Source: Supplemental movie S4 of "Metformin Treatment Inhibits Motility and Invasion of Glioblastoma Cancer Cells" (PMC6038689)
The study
The authors treat two cultured human brain tumour cell lines, SF268 and U87, with the diabetes drug metformin and test cell viability, movement on a flat surface, invasion, adhesion to collagen and Akt signalling.

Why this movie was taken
It is the treated half of a pair for a random motility assay; the untreated U87 cells are in movie S3. The U87 cells here received 2.5 mM metformin for 24 h. They move in medium with serum, at 37°C, filmed with a 20x objective. There is one panel and no fluorescent marker is described; the greyscale image looks like phase contrast, in which bright halos are optical. The methods give one image every 60 seconds or every 3 minutes for 2 h, without saying which was used here; 40 frames would fit 3 minutes, but this is unsure. No clock or scale bar is visible in the frames supplied.

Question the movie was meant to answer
How do individual metformin-treated U87 cells behave over the recording, in shape and position, for comparison with untreated cells?

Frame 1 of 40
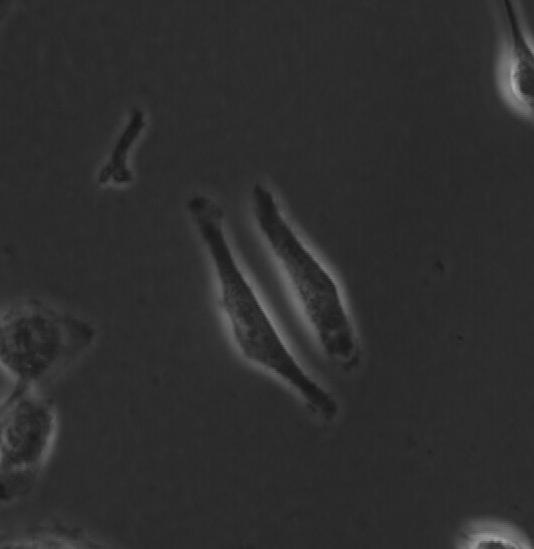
U87 cells are adherent glioblastoma cells that crawl singly. In such cells, actin polymerisation driven by Rac and Arp2/3 pushes a thin lamella forward, integrin adhesions anchor it, and myosin II pulls the body and tail along, all at the cost of ATP. Metformin is known from other work to inhibit mitochondrial complex I, which can activate AMPK and alter Akt signalling, so 24 h of drug could affect energy supply, adhesion turnover or polarity. The recording tests how these treated cells change shape and position, though only the untreated movie can tell us what the drug altered.

At the start the cells are attached and sparse, and their shapes differ. Two central cells are narrow bipolar spindles lying side by side without obvious contact; their blunt, slightly widened tips are probably small adhesive protrusions, and neither end is clearly the front. At the left edge, a flatter cell spreads a thin, fan-like lamella with a dark corner away from its granular body, and appears to touch the cell below. Bright halos mark thicker, perhaps less spread cells at the right and lower edges. The short forked body above the spindles is much smaller and shows no nucleus, so it may be a cell fragment. A single frame cannot show which of these are moving.

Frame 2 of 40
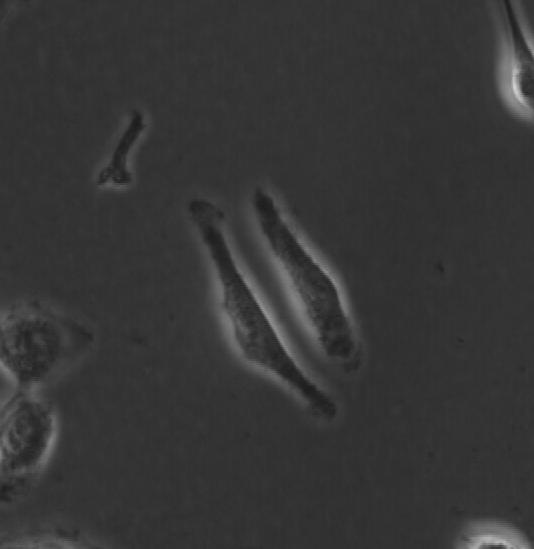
The cells remodel their edges over this one interval (probably one or three minutes) without carrying their bodies along. The left spindle's upper tip changes most clearly: its dark knob flattens into a thin, more even fan, which fits a small actin-driven lamella spreading there, while its body and opposite tip stay in place. The neighbouring spindle's upper tip pulls back very slightly, and bright spots near its lower end lose contrast, perhaps as vesicles or a surface fold shift; a thin lip persists beyond that end. The flat cell's dark lamella corner also becomes paler, as a thickened ruffle would when it flattens, although a small focus or brightness change could contribute.

Actin turnover therefore probably continues after 24 h of metformin, but one step cannot show whether these protrusions will last or set a direction. The small forked body barely changes, so its identity remains open.

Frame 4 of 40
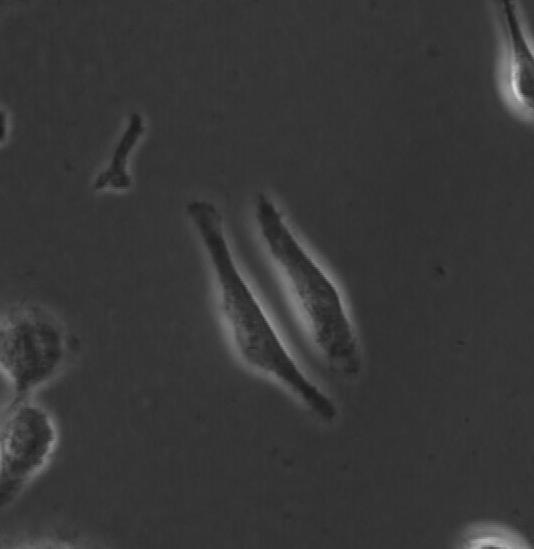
The flat cell at the left edge is withdrawing its lamella. The side pointing toward the spindles collapses over two intervals, its triangular corner shortens to a small dark remnant near the granular body, and the body stays largely in place. Lost adhesions at that edge plus actomyosin contraction would explain this, as would protrusion that no longer outpaces inward actin flow. The earlier fading of the corner was thus more likely the start of withdrawal than a ruffle flattening.

The cell below withdraws too: the broad, dark-edged thin sheet at its lower end, away from the flat cell, narrows into a taper, and its upper border draws in, while the link between the two cells thins but holds. Loss of spread area at both ends suggests that its adhesions are weakening.

The left spindle's upper fan narrows again, so that spreading was brief. Its neighbour's upper tip retracts a little further, while the lip at its lower end only rearranges; the slight downward shift of all the cells is the field sliding, not crawling. These treated cells can still contract and remodel; whether metformin favours retraction needs the untreated cells.

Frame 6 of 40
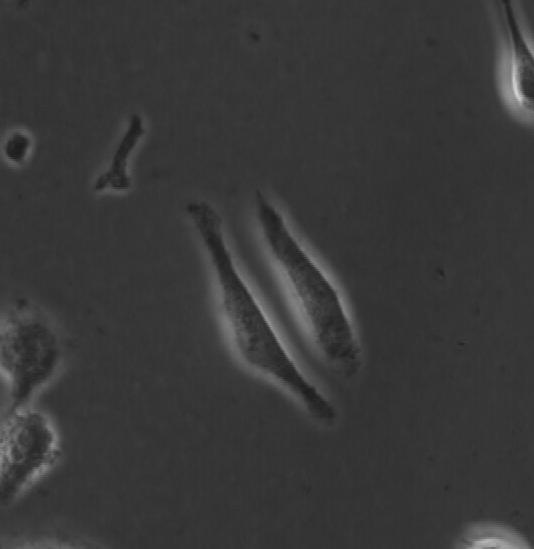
The flat cell at the left edge finishes withdrawing the lamella that faced the spindles and shifts its edge activity elsewhere. The dark remnant of the corner fades into the margin, while a small dark spot, probably a ruffle, appears on its upper border and persists. Its body tapers toward the cell below, so the link still holds and may be under tension. The lower cell's smooth outer border turns irregular, with small bumps that could be ruffles or weak blebs; too little is resolved to choose.

The right spindle draws its blunt upper tip into a fine point reaching slightly outward, as a thinning tail or a new slender protrusion might. Its lower lip rearranges without advancing, so neither end acts as a front. Neither spindle body travels, so remodelling continues without productive crawling so far.

A small, compact body arrives from the left edge within one interval, then barely moves. It is probably a drifting fragment that settled, rather than a crawling cell.

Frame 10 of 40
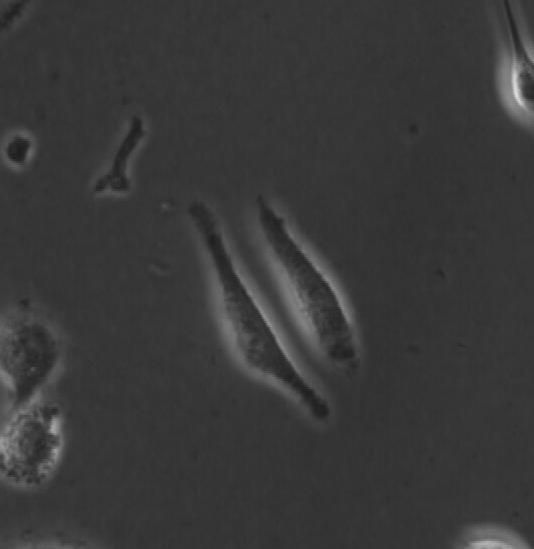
The cell below the flat one at the left edge gives up its elongated shape and rounds up. Its tapering lower end holds for two intervals, then pulls in within one, as a tail does when its adhesions fail under actomyosin tension. Small knobs spread from its outer border around most of the visible margin and rearrange between frames. That now favours blebs, where cortical pressure pushes out poorly anchored membrane, over the ruffles I left open, though retraction folds could look similar. Mitotic rounding, early death or simple partial detachment could all do this; recovery, division or collapse would separate them.

The flat cell above keeps its body, upper-border spot and taper toward this neighbour. The left spindle gradually draws its lower tip in slightly, and the right one loses some of its lower lip, so neither is advancing. A dark process, probably another cell's extension, enters at the upper left corner. Metformin's part in the rounding cannot be judged from one cell.

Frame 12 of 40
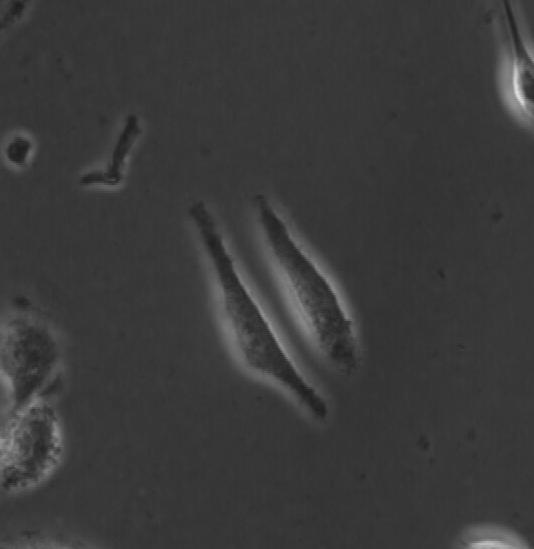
The rounded cell at the left edge keeps its granular, knobbly border, which rearranges without dividing or collapsing; continued blebbing still fits. Its lower end bulges outward slightly, too little yet to call respreading. In the last interval, a small dark flap appears in the angle between it and the flat cell, probably a new ruffle or lamella from the flat cell, although its owner is unclear. Both spindles remain in place. The right one roughens its lower end and side margin, again remodelling without crawling.

The forked body changes shape in a single step: after keeping one rigid outline through every earlier frame, it replaces its two short lower prongs with a single longer arm pointing away from the spindles, while its stem shifts a little. Nearby settled material does not jump with it, so the stage did not cause this. An abrupt swing between rigid states suggests a passive fragment pivoting on its attachment. Enucleated fragments in other systems can extend and retract processes, so a living cytoplast or small cell remains possible, but no gradual protrusion is seen.

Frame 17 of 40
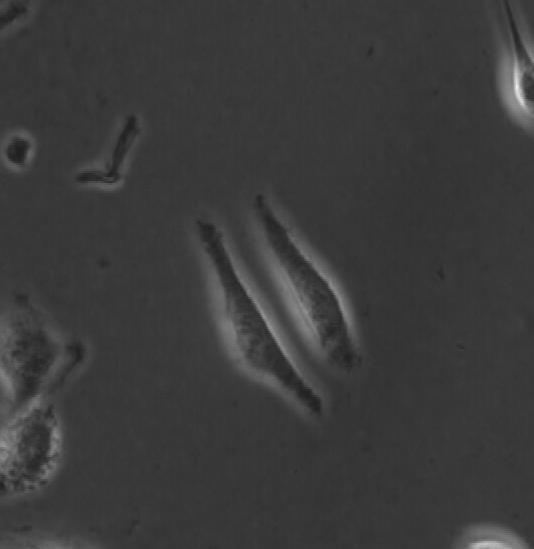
The flat cell at the left edge is probably rebuilding a lamella on the side where it withdrew one earlier. The small flap beside its lower neighbour holds for two intervals, thins to a faint line, then advances toward the spindles and thickens into a dark, knobbed margin. A pale zone now lies between this margin and the granular body, as expected if actin polymerisation pushes out a thin sheet whose edge ruffles upward. Its upper end now sits against the flat cell, which favours that owner, though its base still reaches the contact with the rounded neighbour. The cell body has not followed, so this is renewed protrusion rather than crawling.

The left spindle shortens instead: its upper tip draws in, mostly in the last three intervals, and its lower tip slightly, leaving the cell about a seventh shorter than at the start. This suggests adhesion release under contraction at both ends without a dominant front. The right spindle smooths its side margin but stays put.

The rounded cell keeps rearranging its knobbly border, so prolonged blebbing still fits, but its lower end keeps extending away from the flat cell and makes it oblong. That is a first sign of re-elongation, and no division is seen.

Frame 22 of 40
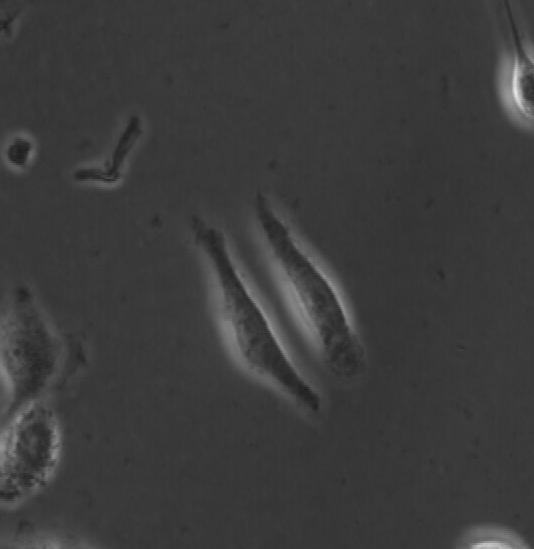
The flat cell at the left edge spreads its new lamella flatter rather than farther. The thick, dark margin holds for one interval, then thins over the next two to a pale, ragged edge that stays about as far out. A ruffle settling onto the substrate, or folding back into the sheet, would do this. The sheet lasts but the body does not follow it, while the dark spot on its upper border moves slightly outward to cap a sharper point.

The rounded cell goes on lengthening at its lower end, which now reaches about as far as it did before rounding, though its border is still made of shifting knobs. Renewed adhesion at that end would explain this. It makes mitotic progression or collapse less likely.

Both spindles now protrude at one end. The left one stops shortening above and sends out a pale, uneven tip while its lower end draws in slightly, a first weak hint of polarity after the two-ended contraction. The right one broadens its lower end into a rounded, pale lip, probably renewed actin-driven spreading, so its earlier loss there was not final. Neither body clearly travels.

The process at the upper left corner shrinks to a faint, branched remnant, probably by retraction.

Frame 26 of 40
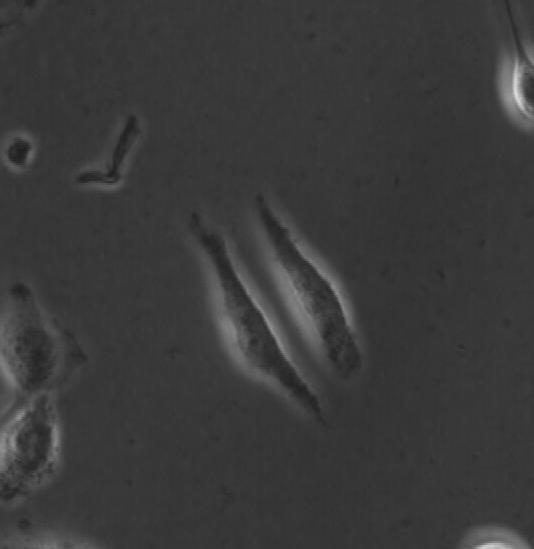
The formerly rounded cell at the left edge now elongates at its other end as well, toward the flat cell. A dark knob appears on its upper shoulder midway through the interval, then merges into a narrowing, cytoplasm-filled upper end by the current frame. Local actin-driven protrusion could do this, as could a bleb that fills with cytoplasm, or tension through the persistent link pulling the cell out. Its lower border stays knobbly and keeps its reach, so this is partial recovery of shape rather than full respreading, but it makes imminent collapse less likely.

The flat cell gathers its ragged lamella edge into a dark, pointed corner without gaining ground, while its upper tip swells into a larger dark cap, probably a ruffle or thickened protrusion.

The left spindle now also pushes a fine point from its lower end, late in the interval, while its upper tip persists; protruding at both ends, it weakens my hint of polarity. The right spindle's lower lip becomes narrower and darker, so that spreading did not build a lasting front. Both bodies stay in place.

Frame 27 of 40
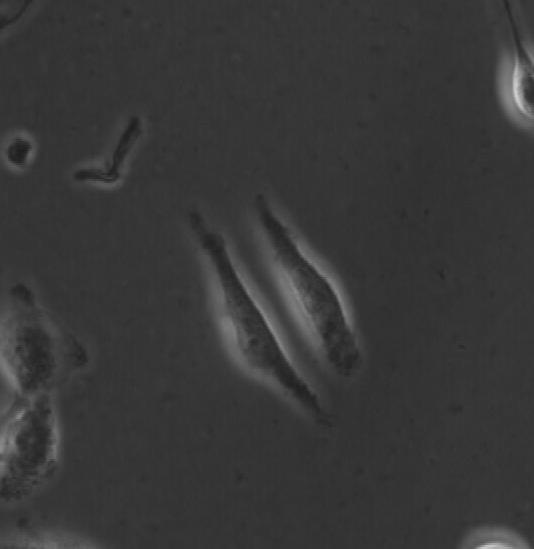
The flat cell at the left edge is probably reworking the edge of its lamella rather than extending it. The pointed corner facing the spindles becomes a broader, darker, blunter flap within one interval but reaches about as far out. New ruffling or local thickening of the sheet would explain this, and its granular body stays put.

The cell below keeps its narrowed, cytoplasm-filled upper end, so its partial elongation lasts at least one more step. Granular material now looks more evenly spread through its lower end, where separate dark knobs stood before. Blebs being drawn back or early respreading would fit, though a slight softening of the image could also hide knobs.

The left spindle's fine lower point widens into a small, pale, split tip, probably a tiny new lamella, with no advance of the body. The right spindle barely changes. At the upper left corner, the faint remnant gives way to a thin curved margin, suggesting that the off-field cell is still remodelling there.

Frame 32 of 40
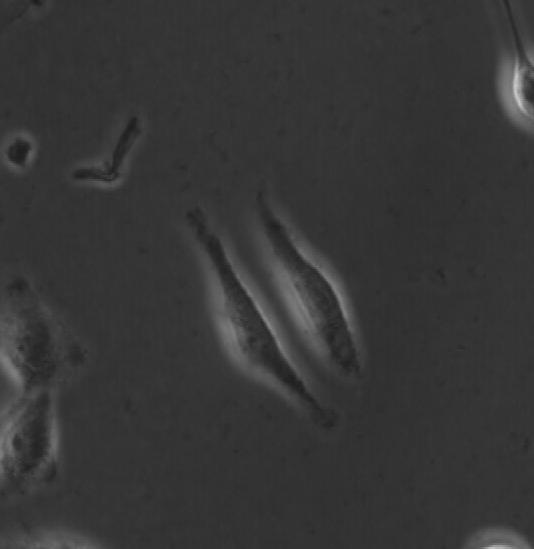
The cell below the flat one at the left edge continues to regain an elongated shape. Its upper end draws into a smooth, cytoplasm-filled taper against the flat cell by mid-interval and stays that way, while its knobbly lower end pales and smooths to one main dark bump. Blebs being reabsorbed as the cortex re-anchors to the membrane, with renewed adhesion or tension through the link, would explain this. The sustained recovery argues against early death or completed mitotic rounding, so the earlier rounding was more likely a temporary partial detachment.

The flat cell's lamella keeps its reach, but its broad dark flap shrinks to a small patch that varies between frames, as ruffles do when they form and collapse on a stationary sheet.

The left spindle enlarges its lower tip into a rounded pad that persists, and widens its upper tip too, probably two competing adhesive protrusions. The right spindle narrows its blunt lower end to a point. Neither body travels, so the protrusions still produce no net crawling.

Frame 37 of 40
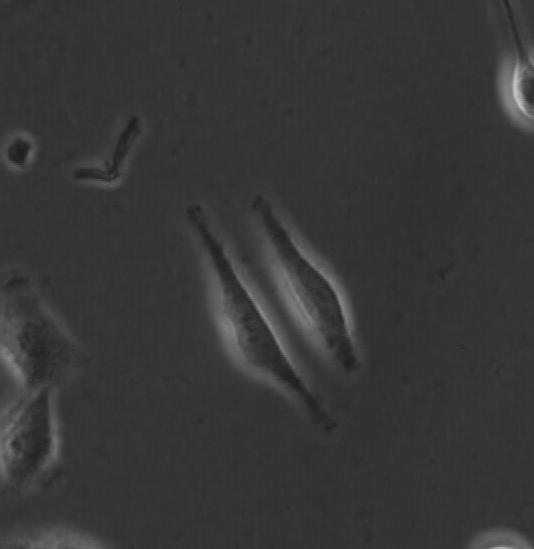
The flat cell at the left edge begins to fill its standing lamella with cytoplasm. The dark ruffle patch fades unevenly to a faint trace, granular material spreads toward the lamella's tip, and the margin above it straightens. Organelle-rich cytoplasm flowing into an anchored sheet, under an edge pulled taut between two adhesive points, would explain this. A dark inclusion in the granular body also shifts slightly away from the cell's rear, so the contents are creeping forward as well as spreading. It is the first hint of the cell's contents following a protrusion, but the tip gains little ground. The cell below keeps its taper, and its remaining bump thins into a pale flap, perhaps early respreading.

The left spindle loses most of its lower pad, after a brief paler widening with a small side spike, and narrows its upper tip, while the right one blunts its upper tip slightly. These remain short-lived protrusions without crawling.

A rod as slim as the forked body's arms appears below the left spindle in only one frame, so it probably drifted past. That resemblance, and the forked body's fixed shape now, support reading the forked body as a passive, hinged fragment.

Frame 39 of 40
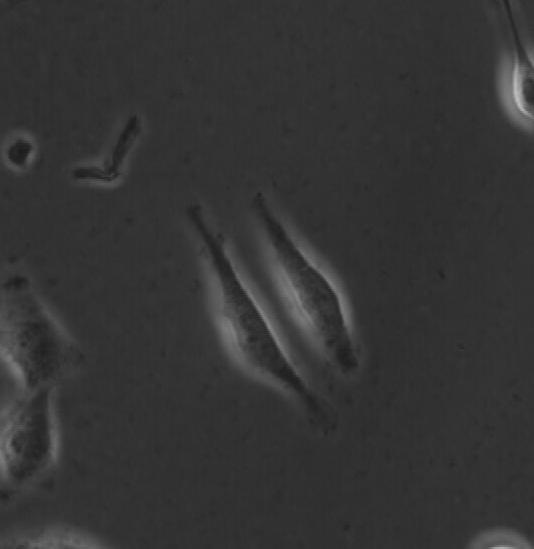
The left spindle re-spreads its lower end. The narrow tip first pales and carries a small dark knob on one side, then opens into a thin, broad fan that reaches about as far as before. Renewed actin polymerisation at an adhesive site that survived the last shrinkage would explain this. Tiny side projections also appear on its upper shaft and persist for two frames, probably small ruffles or spikes, so edge activity is not confined to the tips. The right spindle thins its upper tip and rounds its lower end, and neither body travels.

The cell below the flat one probably respreads at its lower end: the pale flap shrinks, but a thin sheet with a new dark, ruffle-like edge appears beside it at the field edge and persists for two frames. It stands about where this cell held such a sheet at the start, so the early respreading I suggested gains support, although the field edge cuts off part of it.

The flat cell at the left edge keeps granular cytoplasm in its lamella, but a small dark patch at the tip flares and fades without gaining ground, so the filling has not yet carried the front forward. These treated cells still remodel without much visible net migration; only the untreated movie can show whether metformin limits it.

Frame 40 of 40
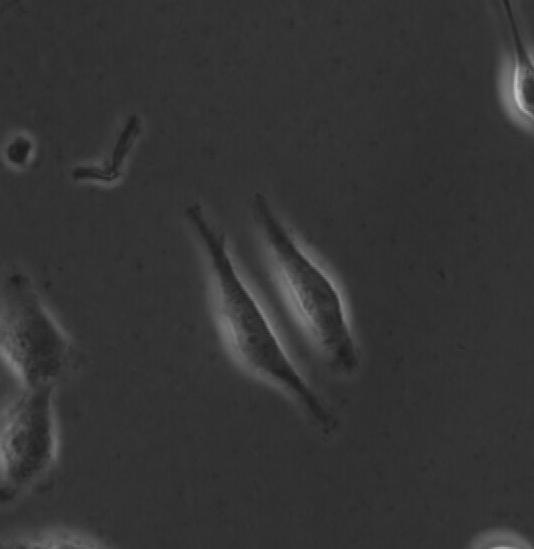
The left spindle draws its lower fan into a narrow, dark process that still ends about where the fan did. Cytoplasm moving into an anchored sheet, or the sheet's sides folding in while its tip adhesion holds, would explain this. The body has not followed, so the fan again failed to become a leading lamella. On its upper shaft, the small projections give way to one short spike, and the ones on the opposite side disappear.

The flat cell at the left edge rounds off its lamella: the faint tip draws back slightly, a brighter halo borders the margin, and the cap on its upper end shrinks. Mild retraction and thickening fit, which weakens my hint that cytoplasmic filling would lead to crawling. The cell below keeps its new lower sheet, whose dark edge thickens, so its respreading outlasts the recording. The right spindle's lower end pales slightly, perhaps by thinning.

The recording thus ends with treated cells whose edges still remodel while the spindle bodies show no net travel and the flat cell's has only crept. Lack of a lasting front is a likely reason; attributing it to metformin requires movie S3 and more cells.

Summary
U87 cells crawl when actin-driven protrusion at one lasting front is coupled to adhesion, myosin contraction and tail release. Here, protrusion and contraction continue after 24 h of metformin, but rarely combine into travel. The frame interval is uncertain, so 40 frames cover about 40 minutes or 2 hours.

The flat cell at the left edge withdraws its lamella by frame 6, rebuilds one by frame 17, and begins filling it with cytoplasm by frame 37 while its body creeps slightly; its edge rounds back by frame 40. The cell below loses a thin sheet by frame 4, rounds up and probably blebs by frame 10, re-extends its lower end by frame 22 and its upper end by frame 32, and regains a sheet by frame 39. The left spindle shortens by about a seventh by frame 17, then re-extends both tips by frame 32; its neighbour repeatedly reshapes its ends. The spindle bodies stay in place. No division or death is visible. Low energy supply or altered adhesion signalling under metformin could contribute, but that is a guess.

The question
The movie answers this partly. The treated cells change shape throughout but show little net movement. The field slides slightly early on, carrying all cells together; relative to settled material, both spindle bodies move less than one percent of the left spindle's length, while their tips retract and extend. The flat cell's contents creep by about a quarter of its granular body's width from frame 22 to 40, and its neighbour rounds reversibly (frames 4, 10, 22 and 40). Speed cannot be given without a scale bar and a certain frame interval.

The untreated movie S3 does not settle the drug's effect. Two broadly spread, ruffling cells there shift their nuclei by about 7% of the treated left spindle's length over 40 frames, if scale and interval match, against about 4% for the treated flat cell from frame 22. But an untreated spindle-shaped cell also reshapes its processes with almost no net travel. Differences in cell shape could therefore explain the contrast as well as metformin, and a few cells per movie, several cut by the field edge, are too few to judge.

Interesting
First, the left spindle is shortest around frame 17, and its tips return close to their starting positions by frames 32 to 40. Retraction fibres or adhesive footprints may guide regrowth, while competing ends stall the body. The return is clear; the mechanism is a guess. Labelled paxillin and membrane, with TIRF imaging, would test it.

Second, the lower left cell rounds, probably blebs, and recovers, with a new sheet about where the old one stood (frames 1, 10, 22 and 40). This suggests transient adhesion loss or raised contractility rather than death; in another cell line, partial loss of adhesion triggers actomyosin-dependent rounding (PMC10165398). I am fairly sure of the recovery, less of the blebs. Faster imaging with LifeAct and a membrane marker, with and without a ROCK inhibitor, would help, as would counting such episodes in untreated cells.

Third, the flat cell's rebuilt lamella stands for many frames while the body creeps only slightly and the tip gains no ground (frames 17 to 40). Protrusion may be weakly coupled to body translocation. Confidence is low, from one cell. Traction force microscopy and an ATP sensor, at several metformin doses, could test whether force or energy limits it.

